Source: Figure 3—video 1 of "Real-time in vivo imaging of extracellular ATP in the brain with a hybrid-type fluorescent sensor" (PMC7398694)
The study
The authors built ATPOS, an ATP-binding bacterial protein (FoF1-ATP synthase ε subunit, Q105C) labelled with the dye Cy3, and test it in vitro, on cultured neurons and in the cerebral cortex of living mice.

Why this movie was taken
It is a test of the sensor in the living brain. Anaesthetised male C57BL/6 mice, 1-2 months old, had a craniotomy, and ATPOS complex was injected into the cortex, where it is anchored to neuronal surfaces by BoNT/C-Hc. Cy3 is the ATP-sensitive channel; Alexa Fluor 488 is the reference. The single panel is a wide-field pseudocolour map of the Cy3/Alexa488 ratio relative to baseline (R/R0); no colour scale is visible in the frames supplied. ATP (10 mM) was pressure-injected for 10 s through a glass micropipette at 300 µm depth; the pipette is not labelled in those frames. The printed clock is relative to injection start (0 s) and runs from -24 s to 154 s. Scale bar 250 µm. A companion movie shows vehicle injection.

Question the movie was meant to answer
Does the sensor's ratio signal change when ATP is applied to the cortex, and if so where, when and for how long?

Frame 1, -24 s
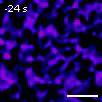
The cortex here is at rest, 24 s before ATP arrives, and its neurons carry ATPOS on their outer surfaces, held there by BoNT/C-Hc. The sensor therefore reads ATP in the extracellular space rather than the millimolar pool inside cells. When its ε-subunit protein binds ATP, it changes shape and alters Cy3 emission; Alexa Fluor 488 serves as the reference, so the ratio partly corrects for uneven sensor loading and tissue movement.

In brain tissue generally, neurons and glia release ATP, which acts on P2X and P2Y receptors, while ectonucleotidases break it down to adenosine, keeping resting levels low. The coming 10 s puff will test whether anchored sensor detects added ATP, how far the signal spreads, and how long it lasts as diffusion, breakdown and unbinding compete.

For now the ratio map shows only weak, scattered patches tens of micrometres across, with no focus or gradient that would mark a source. Because each point is scaled to its own baseline, these patches are not a map of resting ATP or of individual cells. They are probably mostly measurement noise, perhaps with some blood-flow or movement effects; small spontaneous ATP fluctuations cannot be excluded from one frame.

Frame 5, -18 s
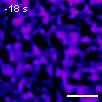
The cortex remains at rest, with no sign of a local ATP release in the 6 s since the last note. The weak patches rearrange every 2 s: those present at -24 s are mostly gone by the next reading, and new ones appear elsewhere without growing, spreading or drifting. ATP released from a cell cluster should instead leave a focus that persists or widens while it diffuses and ectonucleotidases break it down. This turnover strengthens the earlier view that the patches are mainly measurement noise, although releases too small or brief for this wide-field signal remain possible.

The ratio is slightly higher across much of the field at -20 and -18 s than before. With no centre, this is more likely noise or a small blood-volume change, since haemoglobin absorbs the two dyes' light differently, than a tissue-wide ATP rise. A real response to the puff must exceed this fluctuation.

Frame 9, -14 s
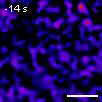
The cortex is still unstimulated, 14 s before the puff, and shows no convincing ATP release. The slightly raised ratio noted at -20 and -18 s continues at -16 s, then falls across most of the field by -14 s. A tissue-wide ATP rise would have to be cleared, and the sensor unbind, everywhere together within about 2 s. A shared optical or blood-volume fluctuation, or frame noise, explains this more simply, though the ratio alone cannot separate them.

Two small spots, each roughly 60 µm across, stand out at -14 s. One overlaps a raised patch seen at -16 s, so a brief local release is conceivable, but neither has a widening halo and chance overlap is likely in such a changeable map. To count as release, a spot should persist and spread over the next readings. These swings show that the resting baseline varies both locally and across the whole field.

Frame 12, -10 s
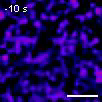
The cortex is still at rest 10 s before the puff, and the two candidate releases from -14 s fail the test set in the last note. Only weak signal remains near either position at -12 s, without the wider, dimmer halo that spreading ATP would be expected to leave. A new small cluster appears about 100 µm from one of them at -12 s, but its bright points are lost by -10 s among weak patches like those elsewhere.

ATP diffusing through the narrow, winding spaces between brain cells probably covers only a few tens of micrometres in 2 s, so this jump does not look like spread from one source. Disappearance alone would not rule out a brief release, since a spot this small could dilute within seconds, but similar spots come and go across the field. Measurement noise therefore remains the simpler explanation, and a puff response should differ by having a fixed centre and lasting through many readings.

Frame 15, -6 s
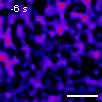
The cortex is still unstimulated 6 s before the puff, but its ratio baseline has shifted upward again, mainly in the half of the field away from the scale bar and along one edge. The strongest patches, tens of micrometres across, appear within one 2 s reading and are separated by near-baseline tissue, so they do not look like ATP diffusing from one source. A slow leak from the ATP pipette should make a single lasting focus, and none is visible.

One edge site deserves watching: a spot there at -10 s is weak at -8 s, then returns larger and stronger at -6 s. Repeated local release is possible, but without continuity it is weak evidence. Sparse sensor labelling could also make a site repeatedly noisy, because fewer photons give a less stable ratio. The uneven rise could equally reflect blood volume or movement.

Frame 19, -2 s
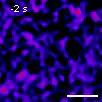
The cortex ends its recorded rest, 2 s before the puff, with no sustained ATP source. The edge site flagged at -6 s is weak at -4 s and close to baseline at -2 s, without a widening halo, so it gives no support for repeated release. The regional rise also reverses: the half that was raised at -6 s now has broad low areas, while stronger patches appear in the opposite half. ATP could not move across hundreds of micrometres of tissue in 4 s by diffusion, so noise, blood volume or movement fits better.

One patch near the edge overlaps itself at -4 and -2 s, but it shrinks rather than spreads, so a brief release is possible but weakly supported. A low-ratio area about 120 µm wide appears only at -2 s; a fixed vessel should not come and go like this. With no lasting focus, there is still no sign of pipette leakage large enough for ATPOS to report.

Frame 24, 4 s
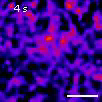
The injected ATP is very probably now reaching ATPOS on the neurons: 4 s into the puff, the first raised area resembling a source joins up near mid-field. At 0 s the cortex still shows baseline-like patches, and at 2 s the ratio is higher but scattered. By 4 s a nearly continuous raised zone, roughly 220-240 µm across at half its height, contains several stronger points. Its lead over the surrounding cortex is about four times the largest seen at rest.

Diffusion alone would probably carry ATP less than 100 µm in 4 s through the winding extracellular space (tortuosity about 1.6, PMC10410222). Pressure-driven flow probably helps, and light scattered from sensor at depth would widen the apparent zone. The signal is still modest, perhaps because few sensors have bound ATP yet, or because light from sensor outside the plume dilutes it.

Spots near the field edge are almost as strong, so strength alone does not set the centre apart; its continuity does. Tissue displacement by the injected fluid remains possible, but the companion vehicle movie shows no such zone at this time, which favours ATP binding.

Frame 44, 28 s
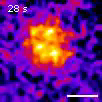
The cortex now gives the response the resting baseline never did: ATPOS around one fixed centre has very probably bound the injected ATP. The source first seen at 4 s keeps its place and strengthens at 6 and 8 s, and by 12-16 s, just after the puff ends, it is about 260-290 µm wide at half height. Cortex near the centre reaches half its rise by about 8 s and cortex 160-200 µm away by about 16 s, so the signal spreads outward, probably by pressure-driven flow and then diffusion.

The zone then widens only to about 310 µm by 28 s, yet its lead over the surrounding cortex grows by more than a third between 16 s and a peak at 26 s. Continued inward diffusion, residual ATP and slow binding to the sensor could sustain this rise after the puff. Dilution and ectonucleotidases, which break down brain ATP rapidly (PMC10830686), probably limit its reach. The strongest points inside shift between readings, so they do not mark individual neurons.

The surrounding cortex rises at 10-18 s and falls back by 22 s while the centre stays high, so scattered light from the centre cannot explain all of it; a shared optical or blood-volume shift fits better. The companion vehicle movie shows no focus over these times, so an injection artefact is an unlikely cause of the central response.

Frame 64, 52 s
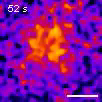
The cortex is now past its peak response: ATPOS in the injected zone is losing its signal, probably because free ATP is falling and the sensor is releasing it. The ratio itself holds to about 40 s, partly because the whole field drifts up; measured against surrounding cortex, the response is already about a fifth below its 26 s peak by 40 s and about half of it by 52 s. It stays centred on the same site and roughly 300-370 µm wide, so the response is fading in place rather than travelling as a wave.

The loss is not even. From 36 to 50 s one pocket, about 70 µm across and 110 µm from the centre, remains the brightest part of the zone in almost every reading, unlike the wandering points before. ATP may linger there near its source or in poorly cleared tissue, or the local sensor may be denser or respond more; the pipette tip is not marked. The gap through the centre at 52 s is probably noise, since it is new in this reading.

Dilution into deeper and lateral tissue, and ectonucleotidases, probably clear the ATP. ATPOS is the most sensitive of the ε-subunit ATP sensors (PMC10830686), so its signal should lag behind ATP loss, and this slow decline is not a direct clearance rate.

Surrounding cortex is higher than at 28 s. Dilute ATP could contribute near the zone, but a rise reaching the field edges better fits a shared optical or blood-volume drift.

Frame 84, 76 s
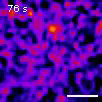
The injected ATP response has now nearly ended: ATPOS in the cortex has probably released most of its bound ATP as free ATP fell towards or below the sensor's binding range. The injected zone is still strong at 56 s and breaks up by 60 s, but on average it stays above its surroundings, with about a tenth of the peak lead left at 76 s. Tissue near the centre and at 200 µm loses half its signal at nearly the same time, about 58-68 s, with no outward-moving ring, which argues against a regenerative wave of ATP release.

The lead over surrounding cortex falls at a nearly constant rate, close to that before 52 s, rather than dropping faster late or trailing off as a simple exponential. One explanation is that free ATP decays exponentially through the sensor's range: occupancy follows the logarithm of concentration in mid-range, so it would fall almost linearly. Unbinding must be fast enough to allow the loss, but dilution and ectonucleotidase breakdown cannot be separated here.

Surrounding cortex also dims, so part of the decline in ratio is shared drift. The spot about 60 µm wide at 76 s lies where the bright pocket stood at 36-50 s, and that site stays above tissue at the same distance from the centre throughout this interval. Lingering ATP or locally stronger sensor signal therefore fits better than a chance spot.

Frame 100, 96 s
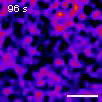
The cortex has lost its ATP response: by about 80-84 s ATPOS in the injected zone no longer stands above the surrounding tissue on average. Free ATP there is probably too low to keep much sensor occupied, so binding appears largely reversible within about a minute and a half. Loss of sensor or bleaching could contribute, and only a second puff would show that ATPOS still responds.

The spot seen at 76 s does not simply vanish. Its site, the same pocket that outlasted the rest of the zone earlier, is raised again at 82 and 84 s and then weakens. A last pocket of ATP or a patch of stronger sensor signal is plausible, although equally strong spots occur near the field edges.

From 84 s the centre slips below its surroundings, and it falls further between 90 and 96 s, when a low area about 200-250 µm across occupies it. The gradual approach makes a single noisy reading unlikely. Local blood-volume change, perhaps after breakdown to the vasodilator adenosine, could alter the ratio, as could loss or displacement of sensor. ATP loss below resting levels is less likely, because resting ATP is normally low.

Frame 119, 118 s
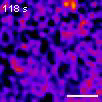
The cortex shows no renewed ATP signal around the injection site, so the response has ended, with no second phase of release over these 22 s. ATPOS there is probably mostly unbound, but its ratio has not simply rejoined the rest of the field.

The centre lies below its surroundings in every reading from 96 to 118 s. On average the low is about 200 µm across at half its depth, centred on the former ATP zone and the lowest area in the field, although it partly fills at 98 and 118 s and its outline shifts with noise. Part of the contrast arises because surrounding cortex has drifted above its resting level, as it also does after vehicle; the vehicle movie has no matching low at mid-field. The centre is also more often at the bottom of the display range than before the puff. Adenosine-driven vasodilation could add blood that absorbs Cy3 light more than Alexa 488 light; bleaching, sensor loss or fluid displacement are alternatives. Free ATP below resting level is less likely, since resting ATP is normally low.

A site near the field edge, about 400 µm from the centre, repeatedly brightens and is strong at 118 s. It has been raised on average since about 4 s and does not fade with the ATP response or spread, so a lasting tissue shift or uneven labelling is more likely than local release.

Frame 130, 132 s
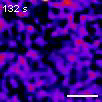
The cortex at the injection site probably carries a real after-effect of the puff rather than only noise. The centre lies below its surroundings in every reading from 120 to 132 s, and on average the low is about 180 µm across at half its depth and remains the lowest area in the field, though its borders keep shifting. Tissue to one side dims too by 132 s, so shared drift still contributes.

ATPOS losing its bound ATP should bring the ratio back to baseline, and low resting ATP leaves little room to go below it. Adenosine-driven vasodilation remains possible: blood absorption commonly distorts fluorescence recorded in vivo (PMC12119086). Injected fluid may also have displaced or washed off sensor, leaving autofluorescence to weigh more heavily on the Alexa 488 reference. The companion vehicle movie shows no comparable low centred at mid-field, which weakens a purely mechanical cause, but it is one trial and its injection site is not marked.

The edge site flickers again, shifting without spreading, so it still does not look like ATP release.

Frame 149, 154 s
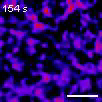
The cortex ends the recording with no second ATP response: nothing spreads from the injection site, and ATPOS there probably remains mostly unbound. The low-ratio tissue at the former ATP zone persists. It looks broken up in single readings, and by 154 s similar lows lie outside it, but the centre is below its surroundings in every reading from 134 to 154 s. A lasting local after-effect is therefore better supported than noise alone, although its cause is unknown. The dimming across the field between 150 and 154 s is no larger than earlier shared swings and need not mean ATP clearance.

The edge site remains raised, shifting within about 100 µm without spreading. A signal that began early in the puff and never faded with the ATP response fits a small tissue shift or uneven labelling better than release.

Overall, ATPOS reported a local response about 300 µm wide that appeared by 4 s, peaked near 26 s, fell to half by about 55 s and was gone by about 80-84 s. The companion vehicle movie shows no such focus, so the response very probably required ATP.

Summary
Cortical neurons carry ATPOS on their surfaces, so the Cy3/Alexa 488 ratio reports extracellular ATP. From -24 to -2 s the resting cortex showed only changing weak patches and field-wide swings, with no lasting source. After injection began at 0 s, a mid-field zone about 220-240 µm wide stood out at 4 s and strengthened in place. By 12-16 s it was about 260-290 µm wide, probably spread by pressure-driven flow and diffusion. It widened only to about 310 µm while its lead over surrounding cortex grew to a peak near 26 s, well after the 10 s puff. That lead then fell at a nearly steady rate, to half by about 55 s and to nothing by about 80-84 s. One pocket about 110 µm from the centre stayed brighter than the rest of the zone from about 36 to 84 s. Dilution and ectonucleotidases probably lowered free ATP, letting ATPOS release it. No second response followed by 154 s, but from 84 s the former zone stayed below its surroundings.

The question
Yes: the ratio rises when ATP is applied. It does so around one fixed site, and the 28 s frame shows it well: a strong zone about 300 µm wide with a weaker halo, unlike anything at -24 or -10 s. The rise is clear from 4 s, strongest near 26 s and lost by about 80-84 s; the 96 and 154 s frames show no remaining focus. The companion vehicle movie shows no focus at any time, only field-wide swings and upward drift like those seen here outside the zone. ATP is therefore very probably the cause, although this is one trial of each and the injection site is not marked. The exact end is blurred by noise and drift, and without a colour scale the size of the rise cannot be read.

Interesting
1. The response peaks about 16 s after the puff ends and then falls almost linearly for nearly a minute, with no plateau followed by a faster drop. ATP decaying exponentially through the sensor's binding range would give such a fall, so it need not mean slow clearance. I am moderately confident in the shape, less in the cause, because the display scale is unknown; graded ATP doses, a lower-affinity sensor and ectonucleotidase inhibitors would test it.

2. The response fades in place, with no outward-moving ring, so added ATP triggered no visible regenerative release here. A companion movie from the same study shows a front crossing the cortex after electrical stimulation, and high-potassium-evoked ATP waves recorded with this sensor travel at about 2 mm/min (PMC10830686), fast enough to reach the field edge within about 12-20 s. ATP alone at this dose was therefore probably not enough to start one. Confidence is moderate; repeat with larger doses, in awake mice and with astrocyte calcium imaging, with and without P2 receptor blockers.

3. The former zone lies below its surroundings in every reading from 84 s to the end; from 96 s the low is about 200 µm wide and has no counterpart at mid-field after vehicle. Part of the contrast comes from upward drift around it. Adenosine-driven vasodilation, sensor loss or bleaching could cause it. I am fairly confident that the low is real and have low confidence in its cause; repeat trials, block adenosine receptors, image blood volume and inspect each dye channel. A second puff would show whether ATPOS remains responsive.

